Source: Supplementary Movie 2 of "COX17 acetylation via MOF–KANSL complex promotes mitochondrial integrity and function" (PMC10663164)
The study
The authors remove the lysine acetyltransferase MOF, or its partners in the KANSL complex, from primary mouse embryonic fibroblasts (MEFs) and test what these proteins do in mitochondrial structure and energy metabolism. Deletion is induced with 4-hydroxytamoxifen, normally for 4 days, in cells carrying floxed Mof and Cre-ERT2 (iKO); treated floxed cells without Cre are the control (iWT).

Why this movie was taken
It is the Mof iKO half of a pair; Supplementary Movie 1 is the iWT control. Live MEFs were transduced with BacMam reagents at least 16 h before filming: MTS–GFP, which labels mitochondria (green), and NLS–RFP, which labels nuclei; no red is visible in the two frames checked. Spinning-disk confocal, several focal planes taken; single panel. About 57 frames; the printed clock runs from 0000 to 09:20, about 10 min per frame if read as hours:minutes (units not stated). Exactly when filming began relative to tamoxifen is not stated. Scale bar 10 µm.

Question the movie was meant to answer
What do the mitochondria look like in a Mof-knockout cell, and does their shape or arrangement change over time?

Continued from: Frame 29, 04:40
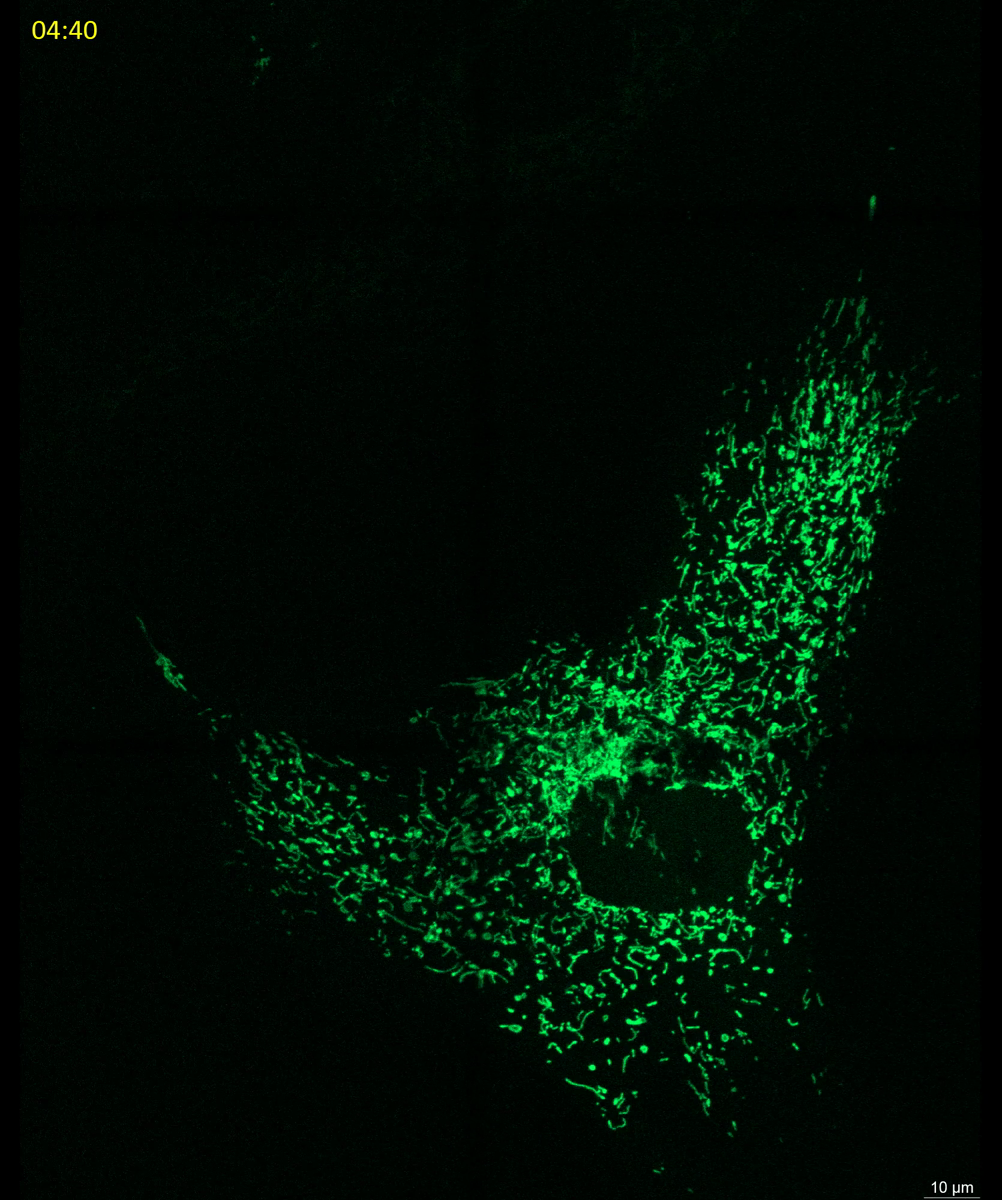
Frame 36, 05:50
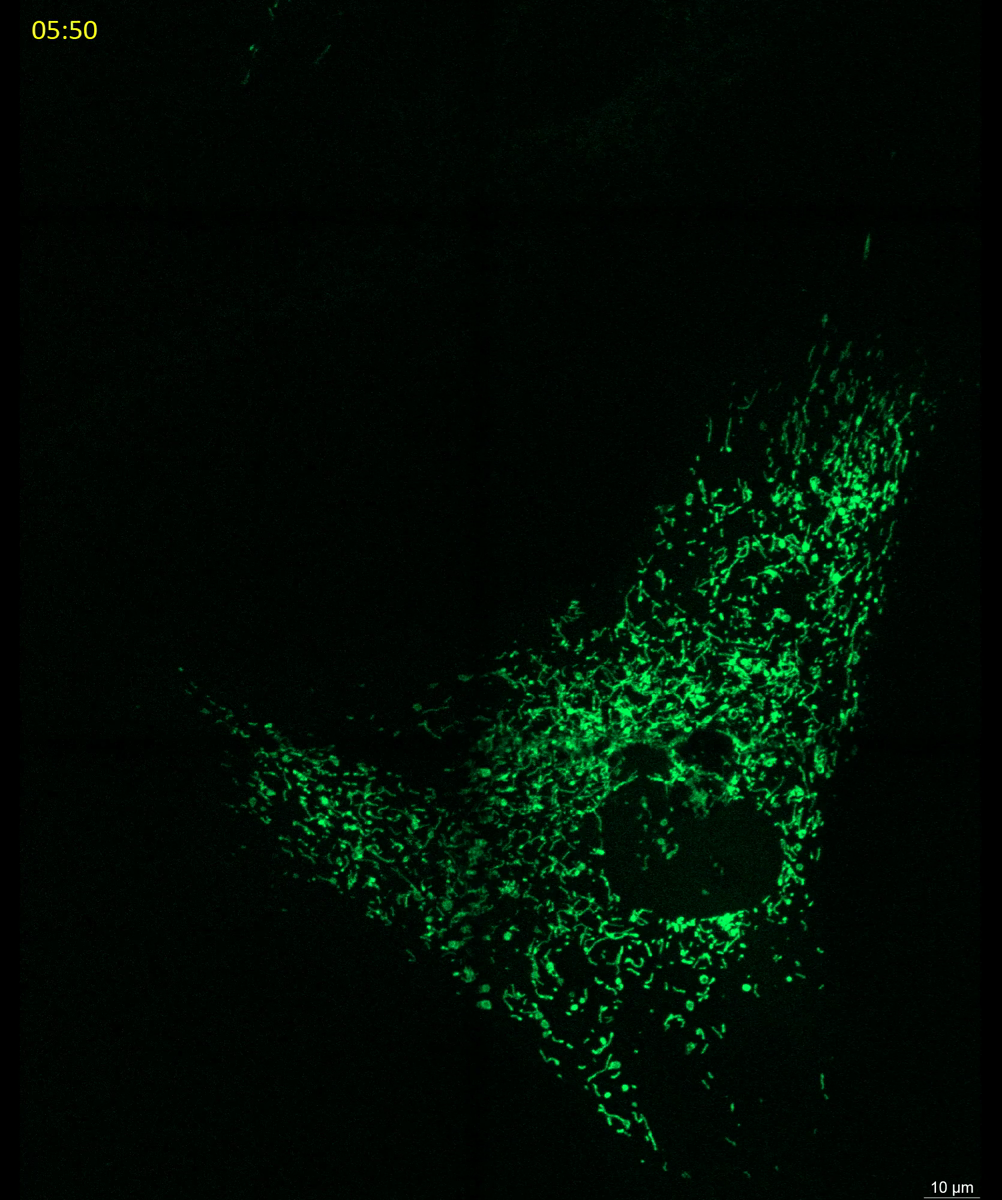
The cell opens up its perinuclear region while its extremities continue to draw in. The dense mitochondrial heap spreads gradually into a looser band toward the broad arm, as the nucleus drifts about 5 µm away from the thin arm. Dispersal weakens the idea that the heap simply marks a microtubule-organising centre.

Beside the nucleus, the smaller void seen since the start persists, about 6 µm across, and its outline becomes cleaner by 05:20. Its interior is dimmer than both the nuclear haze and the cytosol between mitochondria, suggesting a vacuole or another organelle that excludes both. A second compartment differs: it first appears as a crescent on the nuclear flank at 05:40, is rounder and farther toward the concave side at 05:50, and has the same faint haze as the nucleus. It is probably a lobe bulging from the nucleus, with mitochondria across its neck, though no nuclear label confirms it.

The thin arm's tuft unravels into a sparse file and retreats about 10 µm; the far cluster drops back about 8 µm. Beyond the nucleus, mitochondria concentrate along the thin-arm-side margin, leaving the opposite sector sparse. Swollen or ring-like forms there could indicate local stress, but tubules persist elsewhere, so no cell-wide fragmentation follows.

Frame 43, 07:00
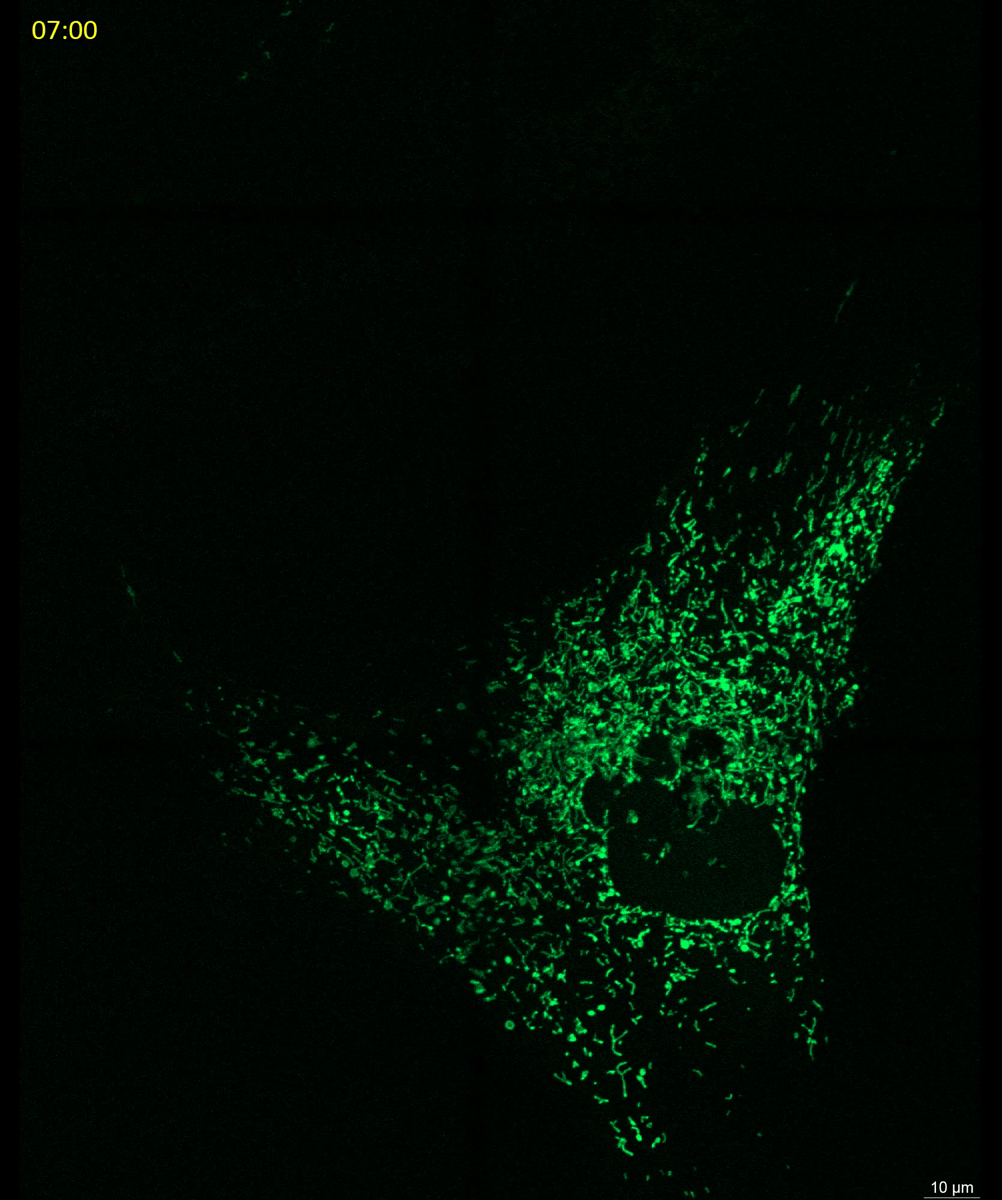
The cell now treats its two extremities differently, re-extending the thin arm while still drawing in the far process. In the thin arm, mitochondria spread apart from about 06:20, and by 06:50 a few reach a slender process roughly 15–20 µm beyond the former leading ones. Their sparseness suggests transport into a new or surviving process rather than bulk flow. The far cluster barely moves until 06:20, then strings out, its trailing part leaving while its tip holds, and shifts about 6 µm back by 06:50. The broad arm's outer margin curves inward and its mitochondria realign lengthwise, consistent with renewed tension.

A third rounded compartment opens on the nucleus's thin-arm flank by about 06:10 and persists, while the mitochondrial boundary between the nucleus and its compartments becomes incomplete. This compartment and the concave-side one share the nucleus's faint haze, so both are probably nuclear lobes. In other work, lamin A/C acetylation by the MOF-containing NSL complex helps maintain nuclear architecture [PMC12484798], but one cell cannot show that its loss causes this lobing. The older void between lobe and broad arm stays darker.

Beyond the nucleus, rods, rings and a branched tubule coexist, so the mixed population shows no progressive fragmentation.

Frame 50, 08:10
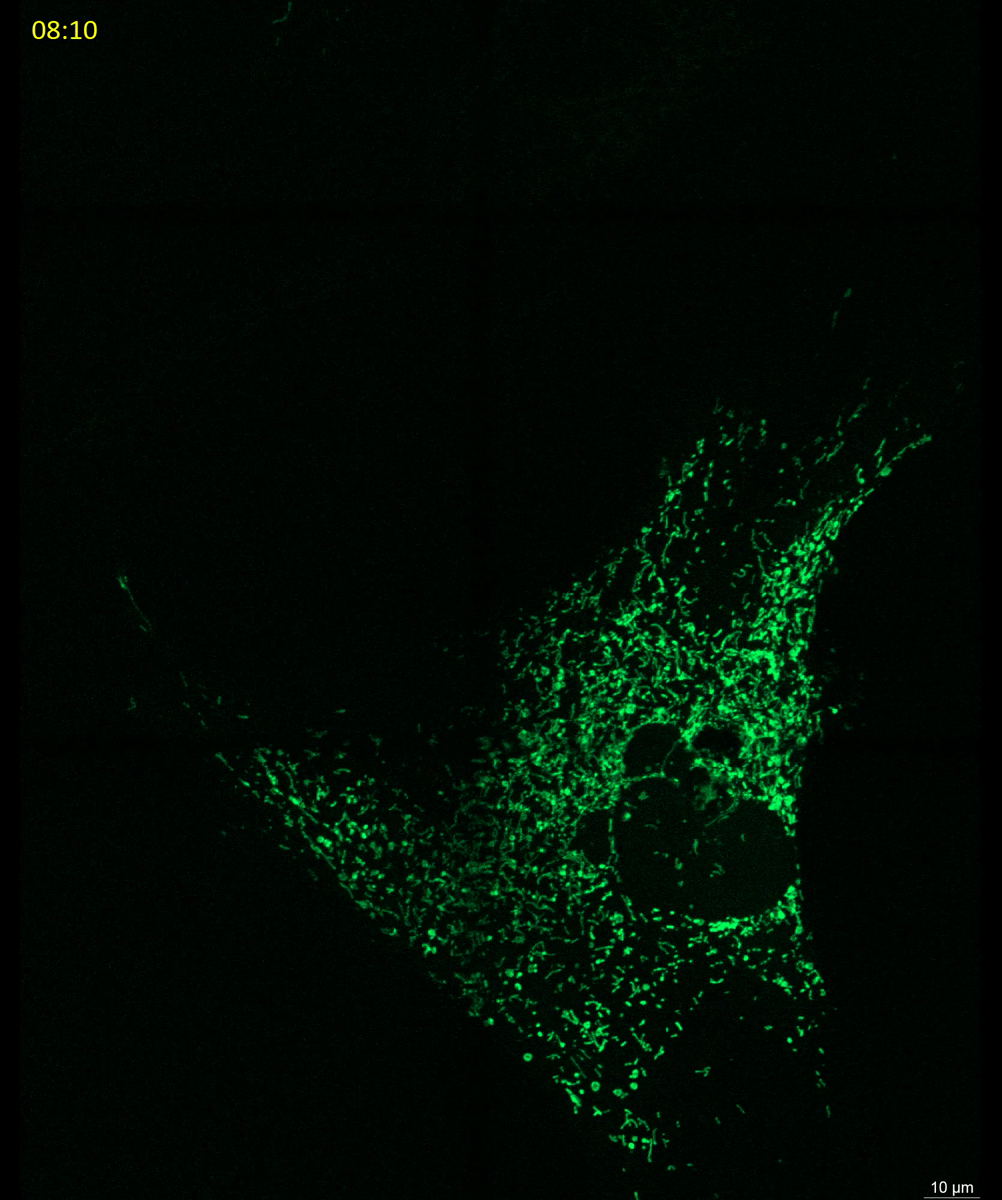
The cell is tightening its arms around surviving anchors. Along the broad arm's outer side, mitochondria move inward by roughly 7 µm and the margin becomes a smooth concave arc, while a narrow file still reaches the arm's corner and the small far cluster barely moves. That fits actomyosin contraction between adhesions that hold. A few faint mitochondrial specks stay in place outside the retreating margin, probably in retraction fibres or very thin cytoplasm. The thin arm's main population draws back several micrometres and lines up along its outer edge, but mitochondria persist in the slender process ahead, so its extension was not a brief excursion.

The compartment nearest the concave side enlarges behind a thin mitochondrial partition. The thin-arm-flank compartment merges with the nuclear outline by 07:20, then a tubule lies across it again by 08:10. Both share the nucleus's faint haze, as nuclear lobes would, whereas the long-standing neighbour remains darker than nucleus and cytosol, as a vacuole or other mitochondria-free organelle would.

Beyond the nucleus, dots and rounded or ring-like forms surround a clearer patch, suggesting local swelling or curling; tubules elsewhere argue against cell-wide fragmentation.

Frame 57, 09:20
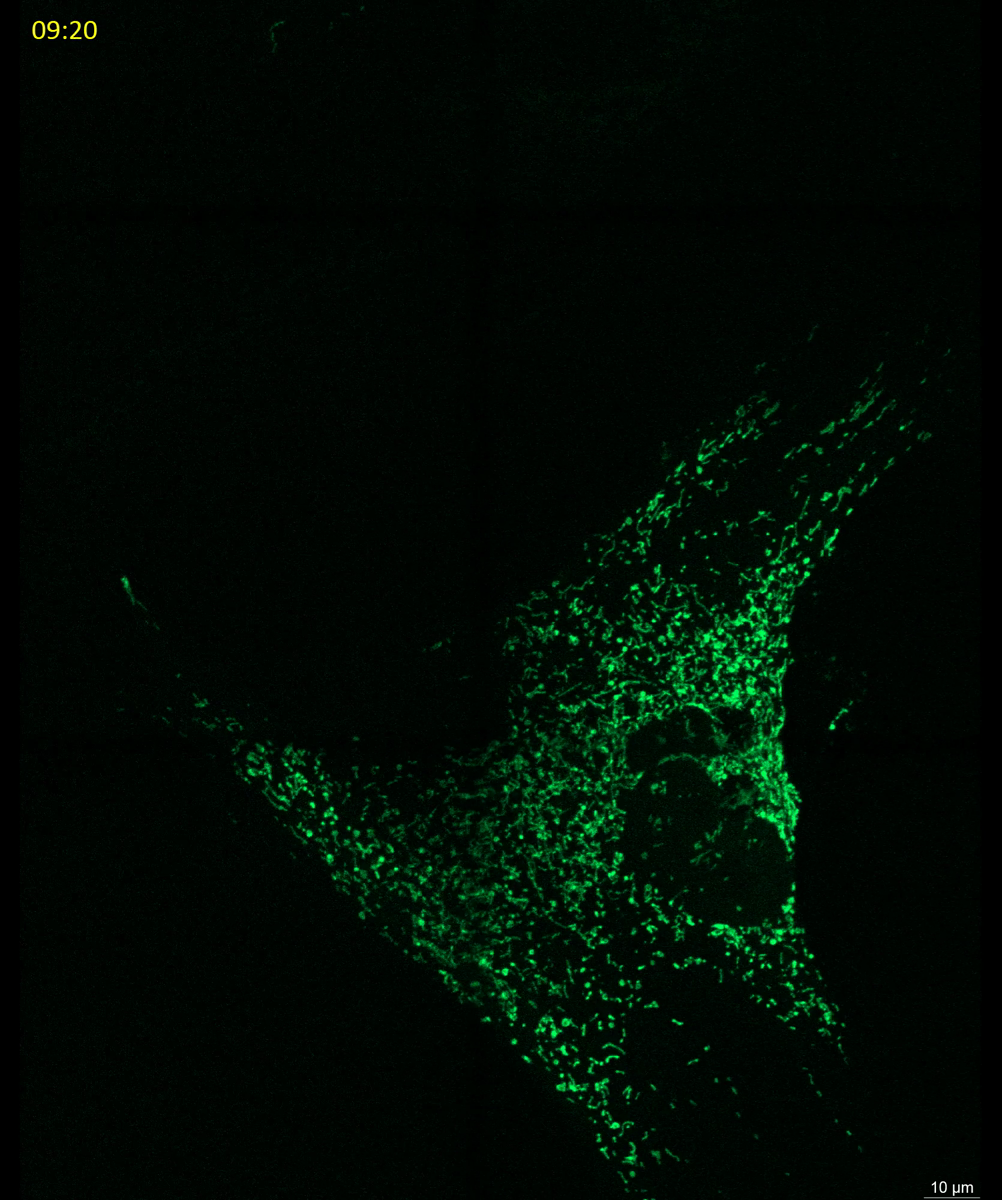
The cell keeps its arms under tension while repartitioning mitochondria inside them. In the broad arm, the dense outer bundle thins from about 08:40 into parallel files fanning toward the tip, probably along microtubules, while the outer margin below it moves inward by about 5 µm. The far cluster holds until 08:40, then strings out and falls back about 9 µm. In the thin arm, mitochondria crowd behind the slender process, whose tip stays fixed, so its anchorage seems to hold. Outside the retreating margin, a bright mitochondrion separates by 08:40, moves outward a few micrometres by 08:50, then stays, so a thin process probably still holds it.

By 08:30 the thin-arm-flank compartment has rejoined the nuclear outline. The concave-side one opens into it at 08:40–08:50; a tubule crosses its neck at 09:00 and 09:20 but not at 09:10, while a mitochondrial wedge indents the outer-margin side. A lobed nucleus explains this best, though unlabelled. The darker neighbour narrows and mitochondria cross it, but it has not vanished.

Beyond the nucleus, the rim loosens and mitochondria advance along the outer margin, leaving a sparse centre. Short rods and dots are prominent and long tubules rarer, but tubules persist: over nine hours, arrangement changes more clearly than shape.

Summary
Fibroblast mitochondria are shaped by fusion and fission and positioned by microtubule motors, while adhesions and actomyosin shape the cell around them. At 0000 MTS–GFP shows tubules packed along a smooth concave edge between two arms, with rods and dots elsewhere. The far process recoiled by 01:20, re-extended by 02:20 and then withdrew again. From about 03:00 mitochondria entered the former concavity, probably as edge tension fell and a lamella spread. Both extremities drew in until 05:50. The thin arm's mitochondria had returned outward by 06:50, and by 08:10 the opposite margin had become concave, suggesting that contraction now dominated there. At 09:20 mitochondria lay in parallel files in the broad arm, along the new concave margin and along the thin arm's outer edge, leaving a sparse sector beyond the nucleus. The presumed nucleus had shifted roughly 20 µm and looked lobed. Membrane, actin and microtubules were unlabelled, so these mechanisms are inferred.

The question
The movie answers the question partly. In this one Mof-iKO cell, mitochondria are mixed from the first frame: tubules, many separate rods and dots, and some ring-like or rounded forms. The paired iWT cell instead starts with long, often branched tubules: its longest tenth of resolved mitochondria exceed about 17 µm, against about 7 µm here, although crowding here tends to join neighbours. So the short forms fit an effect of MOF loss, but one cell of each kind cannot prove it. Arrangement clearly changes, from an edge bundle (0000) to a broad field (03:30, 07:00), then marginal bands and files (09:20). Long tubules also become rarer, the same measure falling to about 4 µm by 09:20, while mitochondria in the least crowded areas keep a typical length near 1 µm; unpacking could explain part of this. The iWT cell shortens too, to about 7 µm, so the change during filming need not come from MOF loss; light stress is possible. Complete fragmentation or lasting perinuclear collapse does not occur.

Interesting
First, the presumed nucleus develops compartments that join and separate (05:40–09:20). They share its faint haze, so lobes are likely; mitochondria across their necks make them look closed off. Weak lamina, abnormal chromatin or cytoskeletal squeezing could cause lobing; the MOF-containing NSL complex acetylates lamin A/C in other work [PMC12484798]. A darker void beside the nucleus is different: it travels with it from 0000 to 09:20, so it is a lasting vacuole or other mitochondria-free organelle. Confidence is moderate. Image a working nuclear marker, lamin, a Golgi marker and a dextran-filled endocytic marker in iKO and iWT cells.

Second, the thin arm's outermost mitochondria occupy nearly the same site at 02:00, 03:30, 07:00 and 09:20, despite withdrawing in between (04:20–05:50). A persistent adhesion or process may be reused, with mitochondria delivered to it. The return is clear; the mechanism is a guess. Film membrane, paxillin and microtubules, then perturb adhesion or motors.

Third, as the outer margin retreats after 07:00, faint mitochondrial specks stay in place outside it, and by 08:40 a bright mitochondrion separates from the margin, moves a few micrometres outward and stops among them. Outward movement argues for a surviving thin process more than for passive shedding. The specks could sit on retraction fibres, where migrasomes form and can carry damaged mitochondria in other cells [PMC9023195]. Confidence is low. A membrane label, a migrasome marker (TSPAN4) and a potential dye would distinguish these, compared with iWT.

